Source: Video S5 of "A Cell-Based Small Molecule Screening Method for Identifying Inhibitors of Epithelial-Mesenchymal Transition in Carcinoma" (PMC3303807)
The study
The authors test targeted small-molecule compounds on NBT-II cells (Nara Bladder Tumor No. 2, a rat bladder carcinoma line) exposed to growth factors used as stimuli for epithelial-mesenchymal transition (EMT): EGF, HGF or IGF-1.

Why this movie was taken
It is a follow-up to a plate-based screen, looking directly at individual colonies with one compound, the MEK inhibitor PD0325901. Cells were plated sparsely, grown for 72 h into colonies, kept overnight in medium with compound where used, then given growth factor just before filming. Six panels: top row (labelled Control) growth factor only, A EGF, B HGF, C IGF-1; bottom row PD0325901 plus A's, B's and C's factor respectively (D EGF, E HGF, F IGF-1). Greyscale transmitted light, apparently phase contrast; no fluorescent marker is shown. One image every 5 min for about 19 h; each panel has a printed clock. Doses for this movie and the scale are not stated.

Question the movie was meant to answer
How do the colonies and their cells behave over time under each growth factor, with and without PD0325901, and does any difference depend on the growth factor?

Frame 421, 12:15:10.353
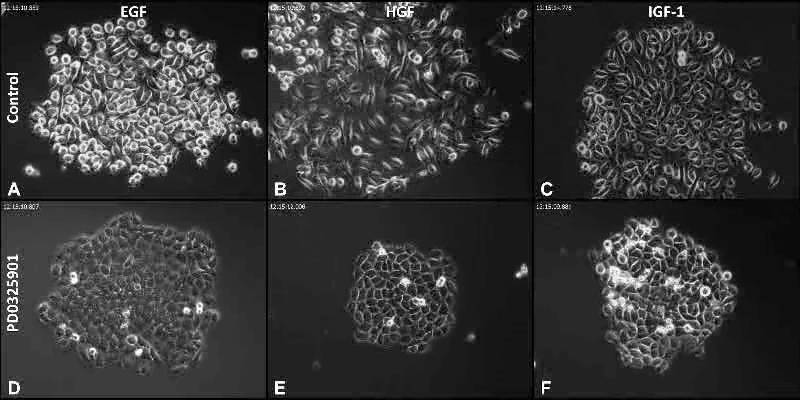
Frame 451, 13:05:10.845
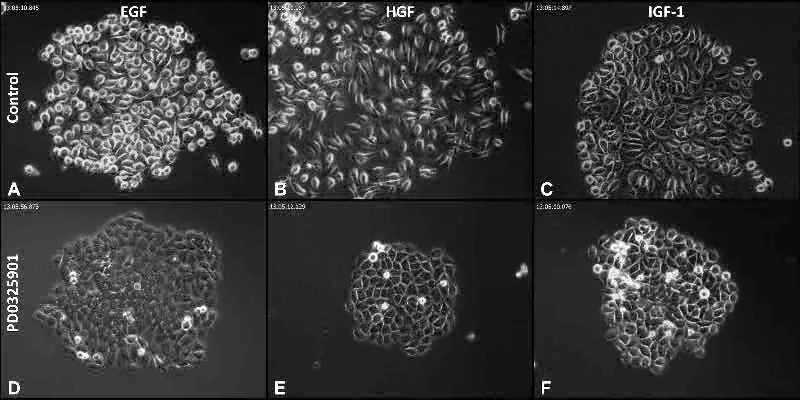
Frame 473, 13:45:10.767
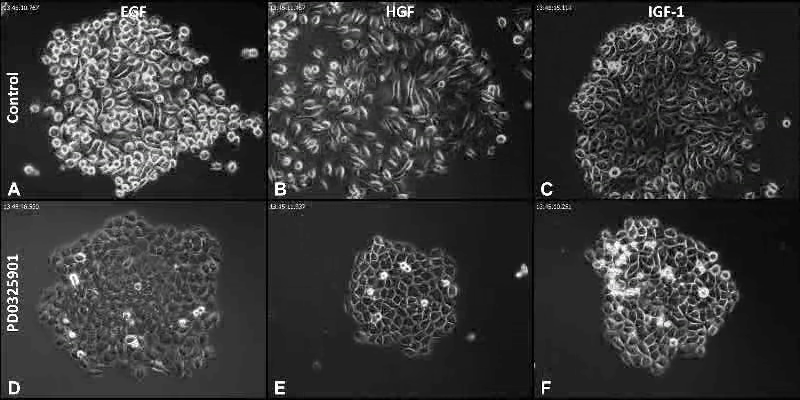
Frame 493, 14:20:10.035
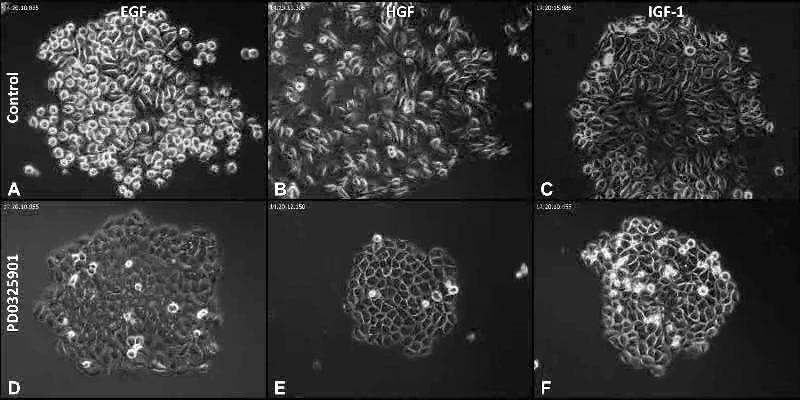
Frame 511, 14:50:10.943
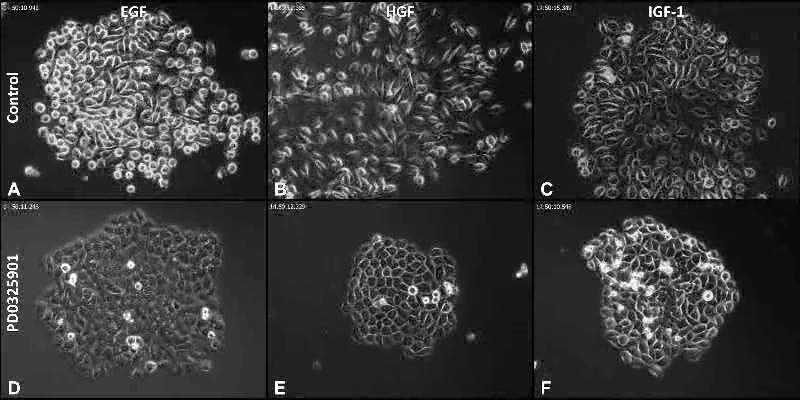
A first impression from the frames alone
EGF-treated cells at the free edge are round while interior cells are elongated. Seen: in later frames, cells along the lower and lateral margins and in small detached groups are mostly round with gaps between them, while mid-colony cells are spindle or crescent shaped and often aligned. The lower file lengthens while packed side by side (13:45) and rounds as it breaks up (14:20). Established: in a simple scattering picture, edge and single cells should be the most spread and elongated. Inference: elongation here may depend on neighbours (confinement, contact guidance or residual adhesion), and losing contact may lead to rounding and weak traction. That could also explain why so few cells escape.

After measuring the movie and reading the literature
Round rim cells, longer inner cells, after EGF
In three of four rat bladder tumour colonies given EGF, cells at the outer rim were less often long and thin than cells further in, but why is untested, and a thin spread edge of the rim cells could be hidden by the poor image.

What cannot be settled comes first. This movie has no membrane label, no traction data and no colony without growth factor, and the packing test below was pooled over colonies. The cause is therefore open.

In the simple picture, cells at the rim of a scattering colony should be the most stretched. In this EGF-treated colony the rim is mostly compact bright rings. At the sharpest late frame, 3 of 38 rim cells were elongated against 23 of 57 interior cells; over three late frames, 12 of 116 against 46 of 168. The interior is mixed, not uniformly spindle: 42% of its cells were round. Hand scoring of shuffled patches agreed, 18 round to 3 elongated at the rim and 7 to 12 inside, though black background in some patches could have betrayed the rim.

The effect repeats unevenly. With late frames pooled, two of three other independent EGF colonies show it; at frame 605 only one of the three does, and S4 leans the other way. Video S1's EGF panel is this same recording. HGF colonies show it in four of four pooled, but this movie's own HGF colony reverses, not significantly, at frame 605. A trend is already visible at frame 1, so EGF need not be its source.

Compression worsens through the movie, but elongated shapes are not aligned with the pixel grid. Rim cells are not mainly dead: in the two colonies measured their median step was 2.2 px per 5 min, equal to the interior, and 4.5 against 3.2 px. Round rim cells in this movie moved beyond 2 px slightly less often than round interior ones.

Do neighbours stretch the cells? Interior cells at frame 605 were longer where there was more free space, and not longer with more neighbours. This speaks against confinement, but thin cells may make their own gaps, and at the EGF rim a weak trend goes the other way (p=0.10). The file that lengthened and rounded is one event. Weak traction is untested. HGF colonies scatter widely and mostly share the gradient, so rim roundness alone does not explain poor escape.

My reading, inferred, is a tall round body with a thin lamella lost in dim, compressed phase contrast; raised gain did not show one.

The paper uses its videos only to show blocked migration; the figures viewed (1, 4, 5) show nuclei and dispersion. Figs 2-3, Table 1 and most supplements were not opened. Scattering of bladder lines is long known; only the rim-interior counts are left as new.

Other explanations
(1) Neighbour-dependent elongation, the reader's idea: for, 1 file event (3, 15) and a weak rim trend (+0.14, p=0.10); against, interior correlations of the wrong sign, pooled across colonies (34). About 15%. (2) Optical or codec artefact: for, isolated rings are easier to fit than touching ones, blockiness in S5 rises from about 1.1 to 1.3 (28), and the effect varies between frames and colonies (34); against, no excess of elongated detections at 0 or 90 degrees (28), effect present in sharper frame 605 of S5 (34) and in hand scoring (19, imperfectly blind). About 20%. (3) Difference already there before EGF: frame 1 trends the same way with few cells (16, 21); no untreated colony exists in this movie. About 10%. (4) Rim cells mostly dividing or dying: against, 55-84% of rim detections in four EGF colonies are round at one frame (34), too many for mitosis (inference), and most rim cells move in the two colonies measured (22); some immobile bright debris is present (2). About 5%.

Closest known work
PMC2375255 (opened, passages): EGF/TGF-alpha scattering and mesenchymal change in human CAL 29 bladder cells, citing Boyer 1989 on the epithelial-to-fibroblastoid change in NBT-II; notes that only a few cells convert. Same process; different line, and no rim-versus-interior shape comparison in the passages read. Left as new: only the rim-interior counts. Not opened, abstracts only: PMC11459176 and PMC10505199 (shape order in dense monolayers), PMC7850623 (epithelial colonies elongate mainly through cell elongation). The search handled 'NBT-II' badly (36), so not finding a match is weak evidence.

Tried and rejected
Dark-core segmentation mixes cells and gaps; weak agreement only (14). First full template batch timed out (17), completed in a smaller set (20). Keyframe search found one clearly sharper frame, 605 (29). Codec orientation test found no grid alignment (28). S1 panel A rejected as a replicate, same footage (13). Raised gain did not show lamellae (12). Results against the reading: S5 HGF reversed at 605, S4 EGF reversed at 605, S6 EGF reversed at 305, S5 EGF n.s. at 305, S1 panel E (gefitinib+HGF) n.s. at 605 (9/47 vs 21/77, p=0.39) (34). Not done: within-colony packing test, alignment measure, long tracks.

